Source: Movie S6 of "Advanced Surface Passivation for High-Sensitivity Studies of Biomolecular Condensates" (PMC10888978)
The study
The authors develop a Pluronic F127 coating for glass used to image biomolecular condensates in vitro. Combined with biotin-NeutrAvidin anchor points, it holds condensates in place for sensitive imaging. There are no cells: droplets form from purified recombinant polySUMO and polySIM.

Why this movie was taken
It belongs to the single-molecule tracking of polySIM newly entering immobilised polySUMO/polySIM condensates. About 0.1% of polySIM carries Atto 647N; imaging is by HILO microscopy, 60x objective, 50 Hz. Spots were linked into tracks with TrackMate (at least 6 detections); the first 100 frames of each recording were discarded. This movie shows the class called mobile (average velocity above 3 µm/s); a companion movie shows the immobile class. Magenta lines are tracks; blue is probably the polySIM fluorescence (colours not stated in the legend). Single panel. The legend gives playback as ten times actual speed; no clock or scale bar is visible.

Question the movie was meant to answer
Where within the condensates do polySIM molecules classed as mobile travel, and what do their paths look like?

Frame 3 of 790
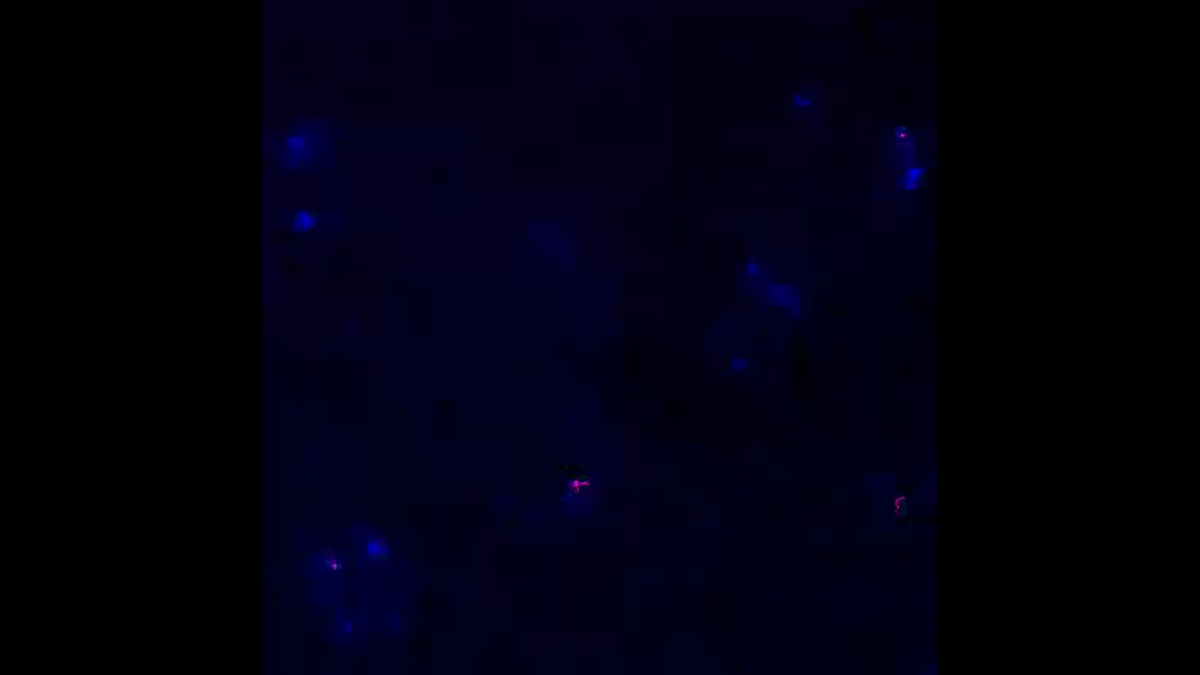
This is a cell-free system of two purified proteins. PolySUMO carries repeated SUMO modules and polySIM carries repeated SUMO-interacting motifs. Each SUMO-SIM contact is weak and short-lived, but many in parallel crosslink the proteins into a dense liquid-like network, which separates from dilute solution as droplets. Biotin-NeutrAvidin anchors hold the droplets while Pluronic F127 limits non-specific sticking to the glass, so the motion of a tracked molecule should mostly be its own rather than the droplet's. With only about 0.1% of polySIM carrying Atto 647N, individual newcomers can be followed as they enter and, presumably, bind and release successive SUMO partners. The mobile class moves above 3 µm/s, about 60 nm per 20 ms exposure, so localisation error may contribute to the apparent speed.

At this early moment, polySIM signal is sparse, in roughly a dozen separate spots and hazy patches, probably labelled molecules within or near condensates. Four sites already carry mobile tracks; the clearest are short, bent and folded back on themselves, suggesting local wandering rather than directed travel. Spots without tracks may be slower molecules or ones detected too briefly. Droplet edges are not visible, so the frame cannot yet place these paths in the interior or at the surface.

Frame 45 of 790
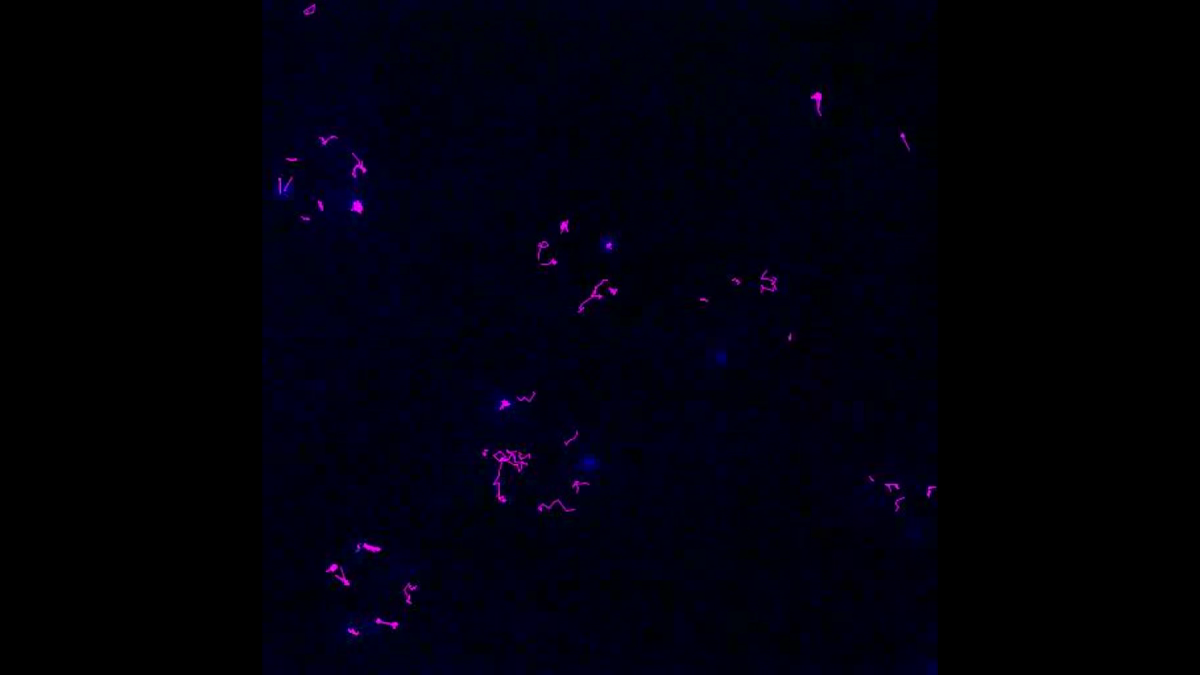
Newly arriving polySIM molecules are now mapping out where they move, and in the smaller condensates that is mostly near the rim. Finished tracks stay on view, so they add up to a cumulative record, and their short arcs form open rings with nearly empty centres, clearest in the two condensates on the left and the upper-central one. The largest, at lower centre, is different: a tangle of longer paths that appears late in the interval lies partly inside it, so its tracks already reach inner and outer zones about equally. With only a handful of tracks in each condensate, chance could still shape these rings.

One reason for a ring could be that newcomers arrive from dilute solution, meet the outer layer first and rebind neighbouring SUMO sites there. The companion immobile-class movie, which shows the same recording, supports capture at the edge: its compact tracks already dot the outlines and are almost absent from the interiors. Slow polySIM is therefore not hidden deep inside, at least in this projection.

Paths differ: one site on the lower-right rim of the upper-left condensate thickens into a dense knot while polySIM signal stays beside it, suggesting prolonged local rebinding or repeat visits.

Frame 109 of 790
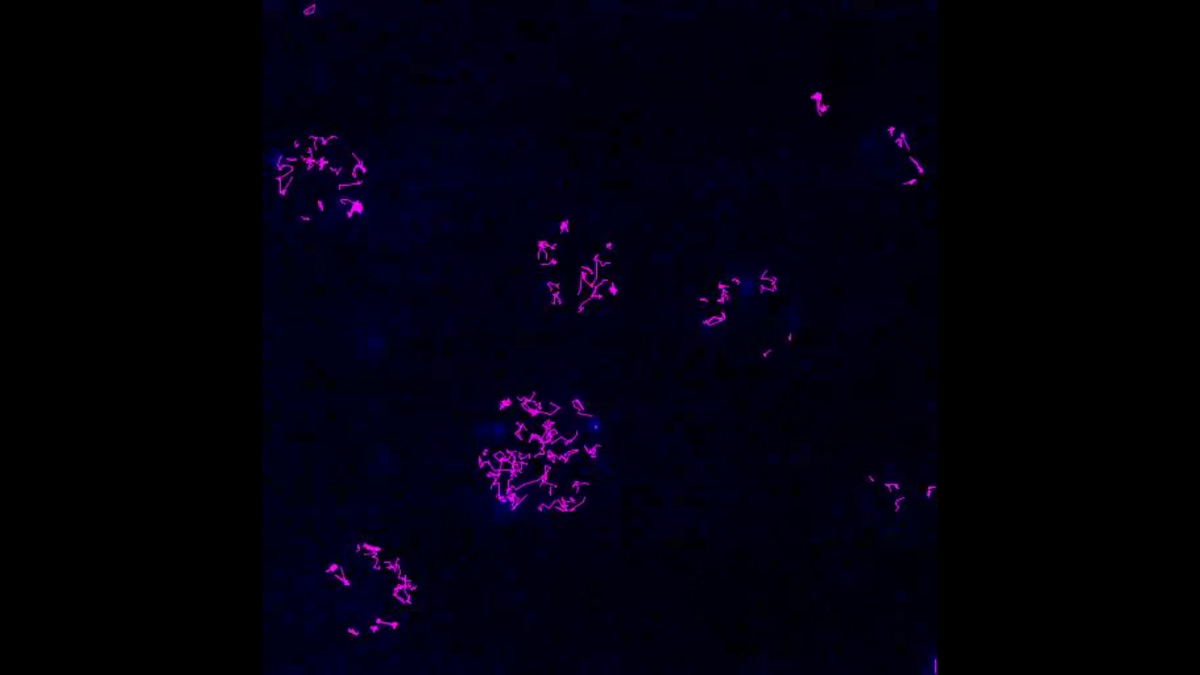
PolySIM in the lower central condensate now ranges through the interior as well as along the edge. Its tracks spread across most of the disc, though its right side is still thin. They accumulate unevenly, with a burst mainly on the left side, a lull, then new tangles near the middle at the end. That could be several entries, or one long-lived molecule whose path was split by blinking or missed detections.

The jagged, overlapping paths fit random diffusion through a fluid network, with bonds repeatedly breaking and re-forming. In projection, though, molecules on the droplet's top or base would also appear central.

Mobile polySIM moves inward in two smaller condensates too. In the upper-left one, a cluster forms well inside its upper half, while the upper-central one gains branched paths through its lower right interior. The ring persists only in places: the lower-left condensate gains a cluster along its right edge while its centre stays empty. For the condensates together, new mobile tracks per area are at least as dense inside as near the edge, so the early rings probably owed much to sparse sampling. Condensates may still differ in size, height relative to focus, or permeability.

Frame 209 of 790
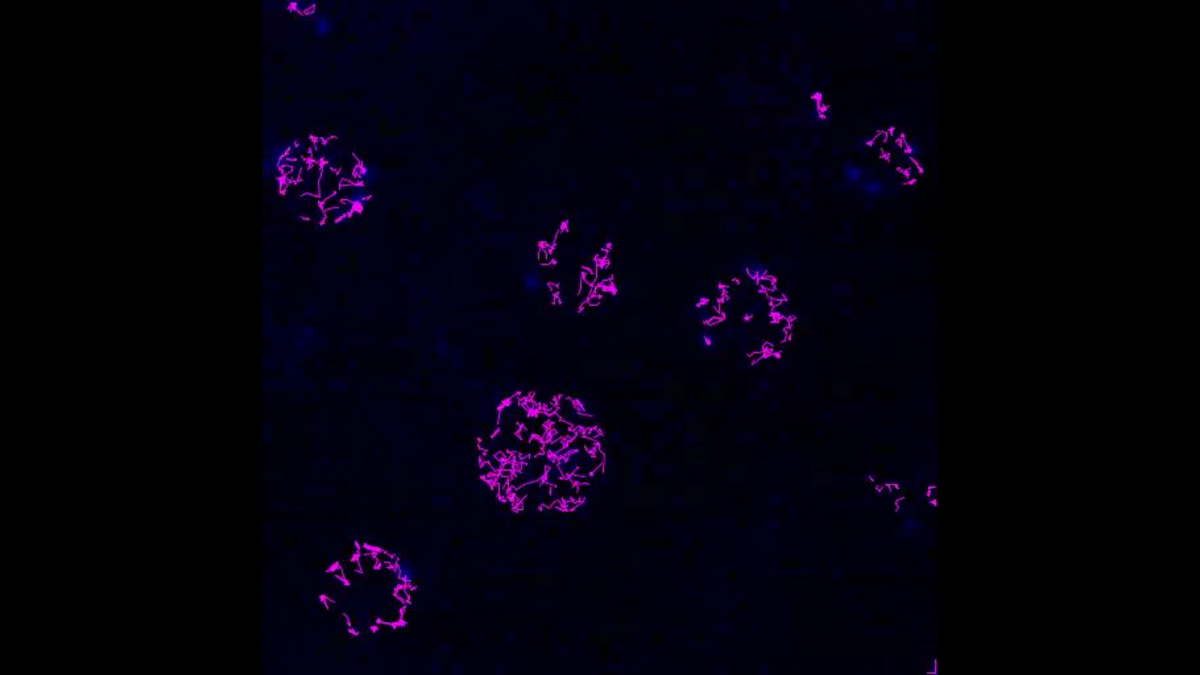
PolySIM now crosses the middle of a second condensate. In the upper-left one, a long path appears about midway through the interval, running from the upper part toward the base, and branched tracks then fill in below it. A molecule probably slipped between SUMO sites faster than it was recaptured, though its unusually long, straight stretch could also be two molecules wrongly linked.

The largest condensate gains the most new track, in a burst early in the interval. Paths fill its thin right side, both inside and along the edge, and others extend its upper and left rim.

Elsewhere, much of the new track lies toward the edge. The right-central condensate gains arcs along its top, right and lower rim, and only a compact track in its centre; the lower-left one nearly closes its ring around an empty middle. Across the five large condensates, mobile tracks are added about twice as densely per area near the edge as inside. In the companion movie of the same recording, immobile tracks favour the edge about sixfold, so polySIM is probably held in an outer layer much more than it is channelled along it, with HILO possibly cutting that layer as a ring.

Paths stop at a steady round outline, consistent with anchored droplets and with free polySIM outside diffusing too fast to be linked.

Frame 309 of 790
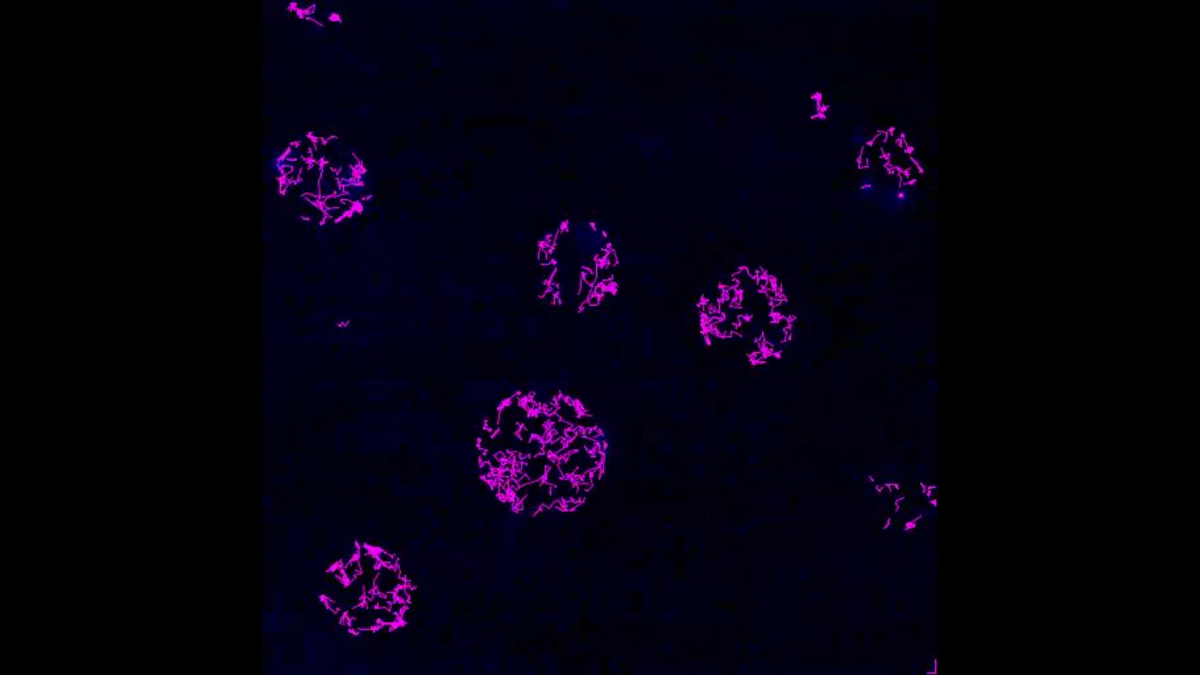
PolySIM now enters the middle of the lower-left condensate, which had kept an empty centre until now. Branched tracks cross its interior late in the interval, after small additions near the base, so I relied too much on that ring: its centre was under-sampled, not closed to mobile polySIM. The condensates with central paths suggest that the network is permeable throughout.

The right-central condensate gains most, first a dense left rim, then paths reaching inward. The upper-central one gains short arcs at its upper right and lower left, leaving a gap through the middle. Per area, mobile tracks are added only about 1.4 times as densely near the edge as inside, whereas immobile tracks in the companion movie are added more than five times as densely there. Mobile molecules therefore appear to roam the interior, while polySIM that stalls does so mainly at the projected edge.

One short mobile track lies outside any obvious condensate, between the two left-hand ones. It is not an isolated contact: polySIM signal has appeared there since the first frames, and by now the companion movie shows several separate immobile tracks in the same small patch. Repeated arrivals in one confined place favour a small anchored droplet, though a sticky patch of glass remains possible.

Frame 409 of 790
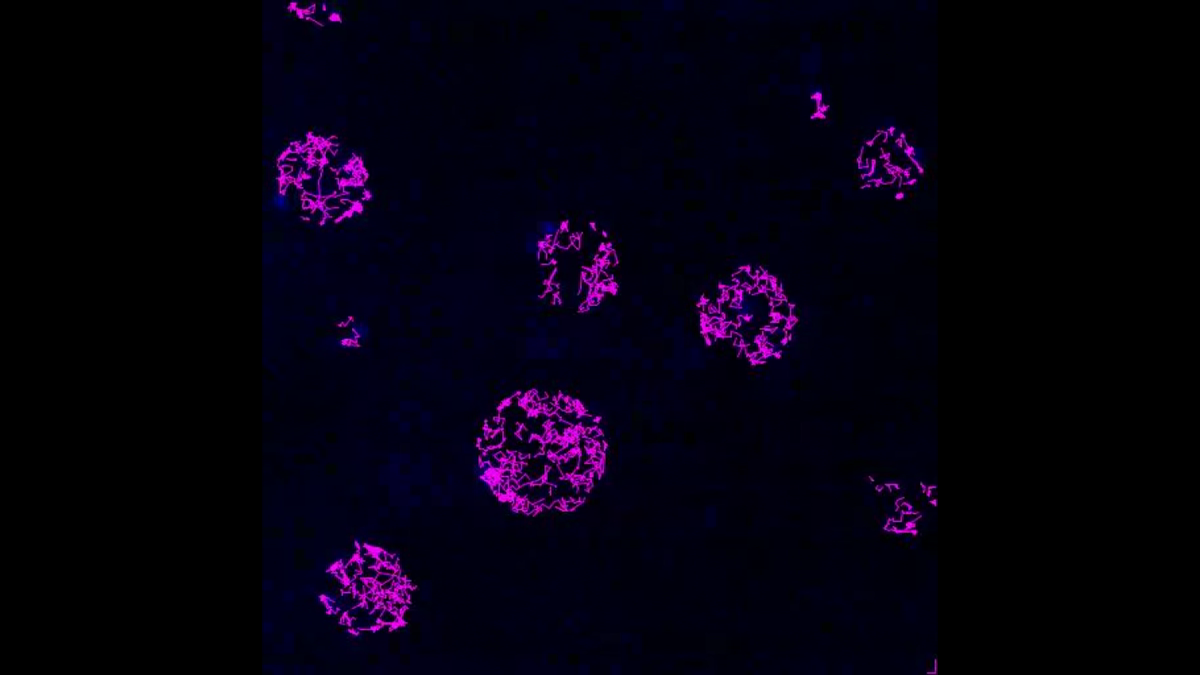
Mobile polySIM now explores condensate interiors strongly: per area, new tracks over this interval are slightly denser inside than near the edge. In the lower-left condensate they criss-cross the centre and right half while the left side stays sparse. The upper-left one fills rapidly in its upper part and right side, and the right-central one gains paths reaching inward, leaving a smaller hole. The largest gains paths right of centre, then a dense knot at its lower-left rim at the very end, probably one molecule rebinding locally or several visits. These changes strengthen the case for a permeable interior.

PolySIM signal also lingers near the centre of the right-central condensate with little new mobile track. The companion movie logs an immobile track at that spot, so a slower molecule occupies the gap. Missing mobile tracks therefore do not mean that polySIM is absent, and binding sites that hold it can lie in the projected centre as well as at the edge.

PolySIM keeps returning to the small site between the two left-hand condensates. A second, thicker mobile path appears beside the lone track late in the interval, and signal is present there at its end, adding support for a small anchored droplet.

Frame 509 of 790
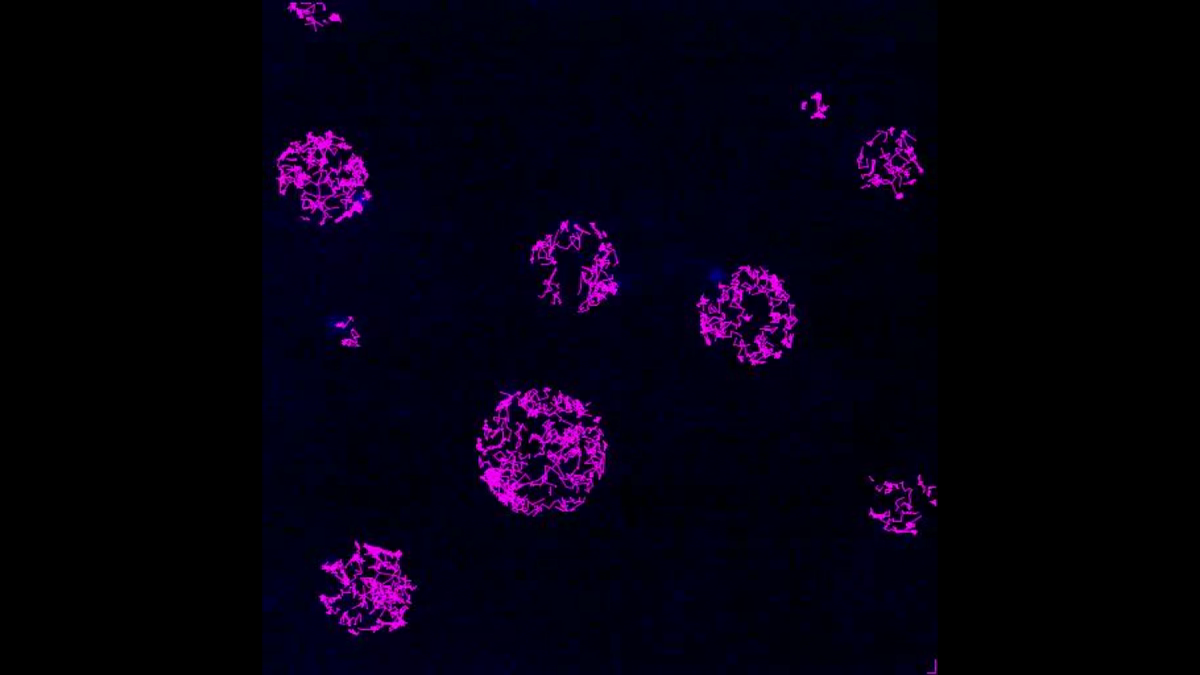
PolySIM fills in the interior of the upper-left condensate over this interval. New branched tracks close the gap between its upper-left and right-hand clusters, so its paths now cover most of the disc. Many short, jagged segments, rather than another long crossing, fit molecules wandering locally between SUMO sites and support a permeable network.

The interior does not fill everywhere. The upper-central condensate gains only small arcs at its edge and keeps its central gap, while the right-central one changes little. The largest thickens its lower-left rim knot, then late in the interval gains paths inside, through its upper-left part and right of centre, so mobile molecules still reach its middle. A short path at its upper-left edge then pokes slightly past the round outline. That may be a molecule caught arriving or leaving, or localisation error.

PolySIM signal and a thicker track return to the small site between the two left-hand condensates, adding support for a small anchored droplet. A separate patch also appears beside the small upper-right site, suggesting a wider capture area than its first path showed, or a second small droplet.

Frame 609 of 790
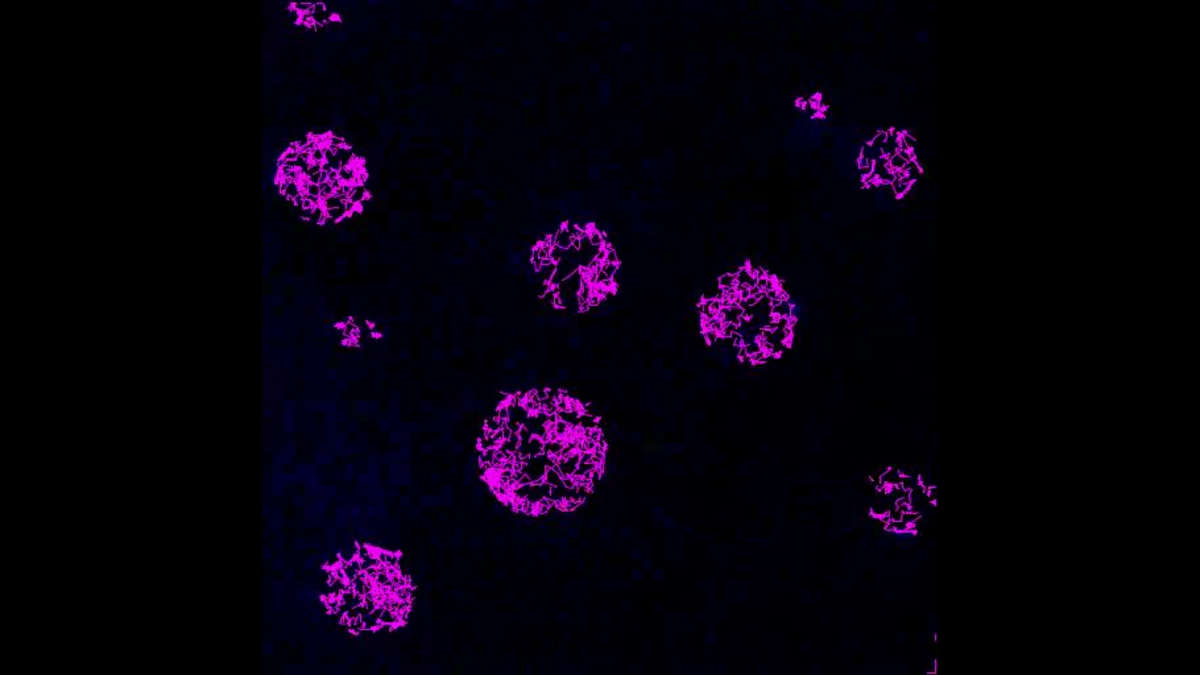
Mobile polySIM now enters the central gap of the upper-central condensate, the last large one whose middle looked empty. A path reaches diagonally inward from its lower right partway through the interval, then short arcs join along the lower-left and upper-right edges. The right-central condensate likewise gains branched paths across its upper-left interior, then at its top edge, narrowing its hole. Per area, mobile tracks are added almost as densely inside as near the edge, which fits a permeable network explored throughout. The companion movie shows the opposite for immobile tracks, which still join almost only around the outlines. Network-bound and network-unbound states have been inferred in other condensates (PMC10264073); here, stalled polySIM may find more available SUMO sites at the edge. A small off-centre gap remains in each of these two condensates, so slower exploration or limited sampling is still possible.

Between the two left-hand condensates, a polySIM spot appears to the right of the existing cluster and leaves two compact mobile tracks, separated from it by a gap. Immobile tracks in the companion movie bridge that gap, so the site is more likely one small droplet than two, although scattered contacts with glass cannot be excluded.

The largest condensate mainly grows denser right of centre, within an unchanged outline, as expected for an anchored droplet.

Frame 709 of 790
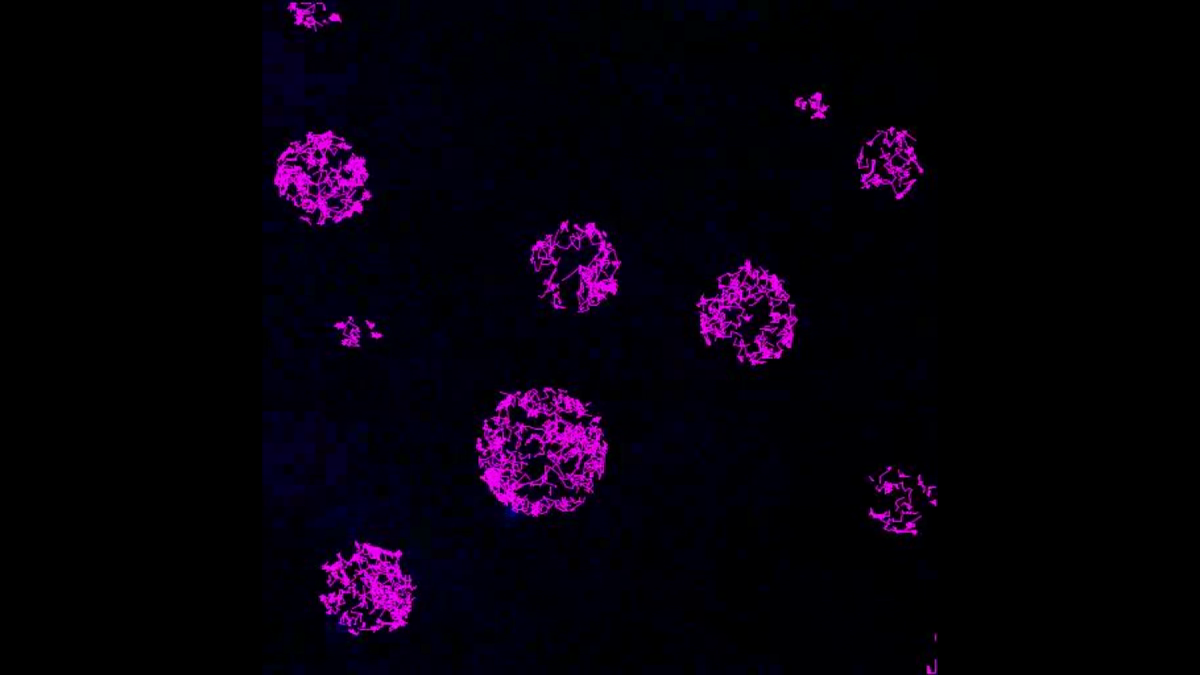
Mobile polySIM adds new tracks two to three times more slowly over this interval, even after allowing for area already covered, and those it adds stay within the established condensate outlines. In the largest condensate, short paths join left of and above the centre, so its interior is still reached. The upper-left condensate thickens slightly at its lower edge, the lower-left one gains a short path in its upper part, and the right-central one a little at its lower right. The upper-central condensate barely changes.

The slowdown follows a drop in polySIM fluorescence just before and after the interval begins. Diffuse signal outside the droplets falls by nearly half within about 20 frames, bright spots in the droplets become rarer, and the companion movie's immobile tracks also slow. Because both classes slow together, fewer detectable labelled molecules are a likelier cause than denser or more restrictive droplets. The fall is too abrupt for steady bleaching alone; weaker excitation or a focus change could also cause it.

PolySIM still arrives and stalls at the edge: signal at the upper-central condensate's left edge leaves no mobile track, but the companion movie logs a new immobile track there. Another brief signal appears at the largest condensate's lower-left rim.

The small site between the two left-hand condensates gains no mobile track, leaving its identity unproven.

